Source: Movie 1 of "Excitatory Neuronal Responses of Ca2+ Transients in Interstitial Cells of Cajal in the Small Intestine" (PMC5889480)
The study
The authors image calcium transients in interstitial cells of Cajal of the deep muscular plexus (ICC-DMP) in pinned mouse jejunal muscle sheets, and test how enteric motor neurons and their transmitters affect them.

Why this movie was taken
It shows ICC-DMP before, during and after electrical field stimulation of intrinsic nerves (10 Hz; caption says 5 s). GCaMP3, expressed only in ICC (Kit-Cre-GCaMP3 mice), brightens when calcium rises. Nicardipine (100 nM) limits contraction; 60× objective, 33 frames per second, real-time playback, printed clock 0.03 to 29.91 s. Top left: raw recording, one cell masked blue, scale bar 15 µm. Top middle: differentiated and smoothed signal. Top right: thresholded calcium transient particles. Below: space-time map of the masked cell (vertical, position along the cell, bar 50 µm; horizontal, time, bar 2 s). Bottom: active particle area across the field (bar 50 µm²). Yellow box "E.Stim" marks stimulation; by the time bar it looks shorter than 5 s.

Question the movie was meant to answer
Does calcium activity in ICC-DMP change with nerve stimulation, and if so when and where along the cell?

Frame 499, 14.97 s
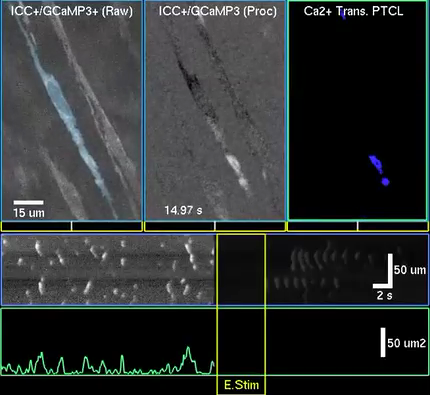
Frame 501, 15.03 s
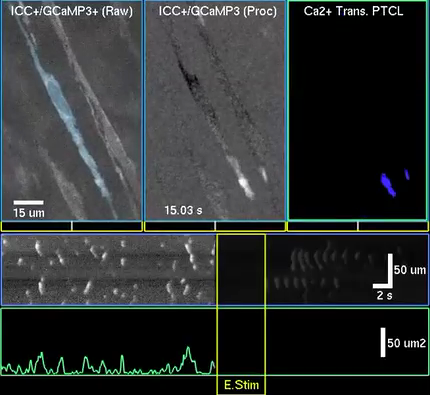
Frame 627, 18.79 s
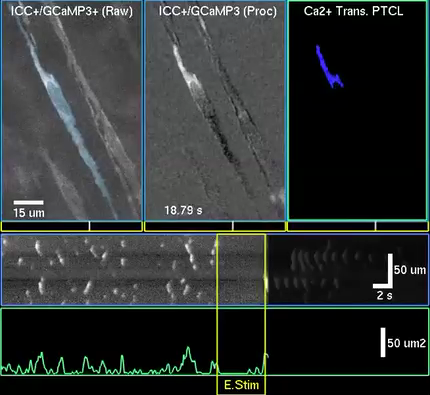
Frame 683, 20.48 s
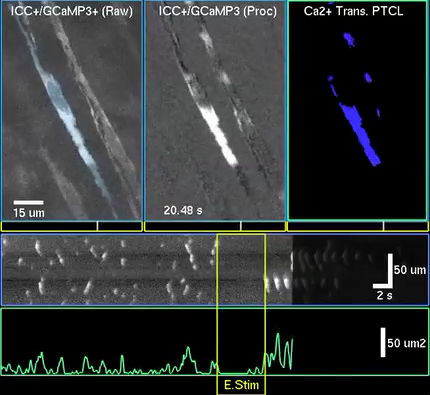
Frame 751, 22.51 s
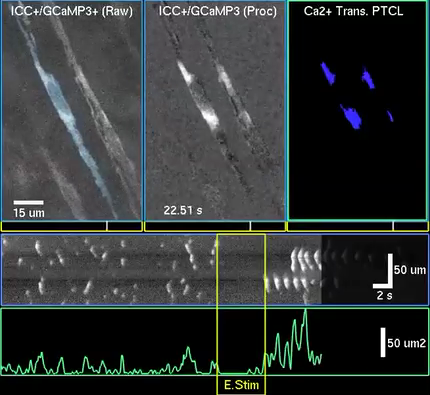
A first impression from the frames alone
Nerve stimulation silences release, then a repetitive overshoot exceeds every earlier burst. Seen: irregular release stops in the box; the field is silent for about 1.9 s and the masked cell for about 3.1 s. Repetitive firing then begins, and active area reaches about 115 µm² against 45-50 µm² before stimulation. Established: these cells receive both nitrergic inhibition and cholinergic/tachykinergic excitation. Inference: inhibition probably dominates first, and slower excitation, rebound or both follow. One trial cannot separate these.

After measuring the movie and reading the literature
Known pause-then-burst response; movie matches the atropine panel
In one recording, nerve stimulation first silences calcium flashes in gut interstitial cells and then drives more frequent flashing, as the paper already reports; the movie is also the same recording as a figure panel labelled atropine, and its stimulation box closes about 2 s before that panel's box does.

What cannot be tested comes first: this is one trial, and TTX, blockers and sham stimulation are absent from the movie, so its pixels say nothing about cause.

The sequence is there. Over the field, particles vanish for 1.86 s, against 0.54 s at most before. The masked cell is quiet for 3.54 s against 1.92 s, then one site fires eight times in 5 s, joined by a second site from 20.6 s. Active area peaks about 2.5 times higher than before. Drift and background do not explain it.

Cell by cell the claim is narrower. None of three cells fires at 15.35-17.3 s within the raw masks, but the silence is clearly unusual in one; the right cell is borderline and the lower-left cell already had gaps near 5 s. Event rate rises in three of three (only three events in one), while peak brightness rises only 1.1-1.4 times. Restarts are staggered: 18.5, 19.0 and about 21.9 s, with flickers in the right cell's upper process from 17.4 s.

The paper reports this: inhibition, escape, strong post-train excitation, and the movie caption points to it. The companion paper attributes the pause to nitric oxide and describes staggered escape. The excitation is mostly tachykinin: it persists with inhibition and muscarinic receptors blocked, falls with NK1 blocked, and NK1 agonists raise firing in TTX. Against a clean story, some measures under NK1 block were not significantly reduced, and no panel isolates inhibition block alone, so partial rebound stays open.

Two cautions concern the movie. Its space-time map is the Fig. 5B map, labelled atropine: 36 of 39 events match, against at most 24 for shuffles and 15 of 42 for panel 5A, and pre-stimulus timing predicts six later events within 0.09 s. Events were read by eye, unblinded. Which label is right is unknown. And the box lasts 3.38 s by the clock for a 5 s train; Fig. 5B's box ends near 20.7 s on that clock. Firing that seems to begin after stimulation then begins during it, although the 21.35 s peak still follows it. The box is about 4.8 s by the movie's own bar, so a scale slip is likely (inference).

Verdict: real, already published, and chiefly useful as a warning about the movie's timing and missing drug label.

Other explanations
1. Pure post-inhibitory rebound. For: burst follows pause; the paper calls the phase 'rebound'. Against: rise persists with inhibition blocked (Fig. 11); NK1 block removes most of it (Figs 9, 12); if Fig. 5B timing is right, firing restarts during the train. About 0.06 as sole cause; a contribution is open.

2. Mainly acetylcholine. Against: atropine lowers post-train frequency only from 2.4 to 1.6, and this recording matches the panel labelled atropine. About 0.05.

3. Movement, focus, bleaching or display. Against: drift at most 0.25 px, steady background, raw pixels agree. About 0.01.

4. Chance quiet spell. Against: field gap 1.86 against 0.54 s; masked cell 3.54 against 1.92 s. For: the lower-left cell alone, and the right cell at the stricter threshold, could be chance. About 0.02 for the field.

5. Box right, train really 3.4 s. For: it is printed. Against: caption and Methods text give 5 s; Fig. 5B draws 5 s over the same events; the box is about 4.8 s by the movie's 2 s bar. Bar and clock disagree by about 1.4-fold; event widths by clock (0.23 s before, 0.25-0.27 s after) are nearer the paper's about 0.2 s, favouring the clock. Box too short about 0.85.

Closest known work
PMC5889480 (source, opened): same phenomenon, and the same recording in Fig. 5B. The figure has an atropine label and a 5 s box; the movie has neither.

PMC5900014 (companion, opened at passages; figures not seen): same cell type and 10 Hz, 5 s train. Inhibition about 2 s, first event after 2.4 s on average (range 0.2-4.5 s), staggered escape among sites and among three cells in one field; L-NNA and ODQ remove the pause. It concentrates on inhibition.

Search hits only, not opened: PMC6416298 (nitrergic suppression of ICC calcium signals in mouse colon), PMC12678811 (secretin suppresses ICC-DMP transients).

Left as new: no biology. Only the movie/figure label discrepancy and the short box.

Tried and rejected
Cell separation in the particle panel mixed cells; discarded. The 'low' mask of a check included part of the masked cell; its traces and 20.4 s restart are discarded in favour of a check. Connected-component counts after the train merged adjacent bursts and the box edge; band peak times used instead. Fig. 5A as the movie's match: rejected (15 of 42). Field-wide synchronous restart: rejected. Much brighter events as the basis of the overshoot: rejected (peak brightness up 1.1-1.4x only). A search for a correction notice found none; weak evidence.

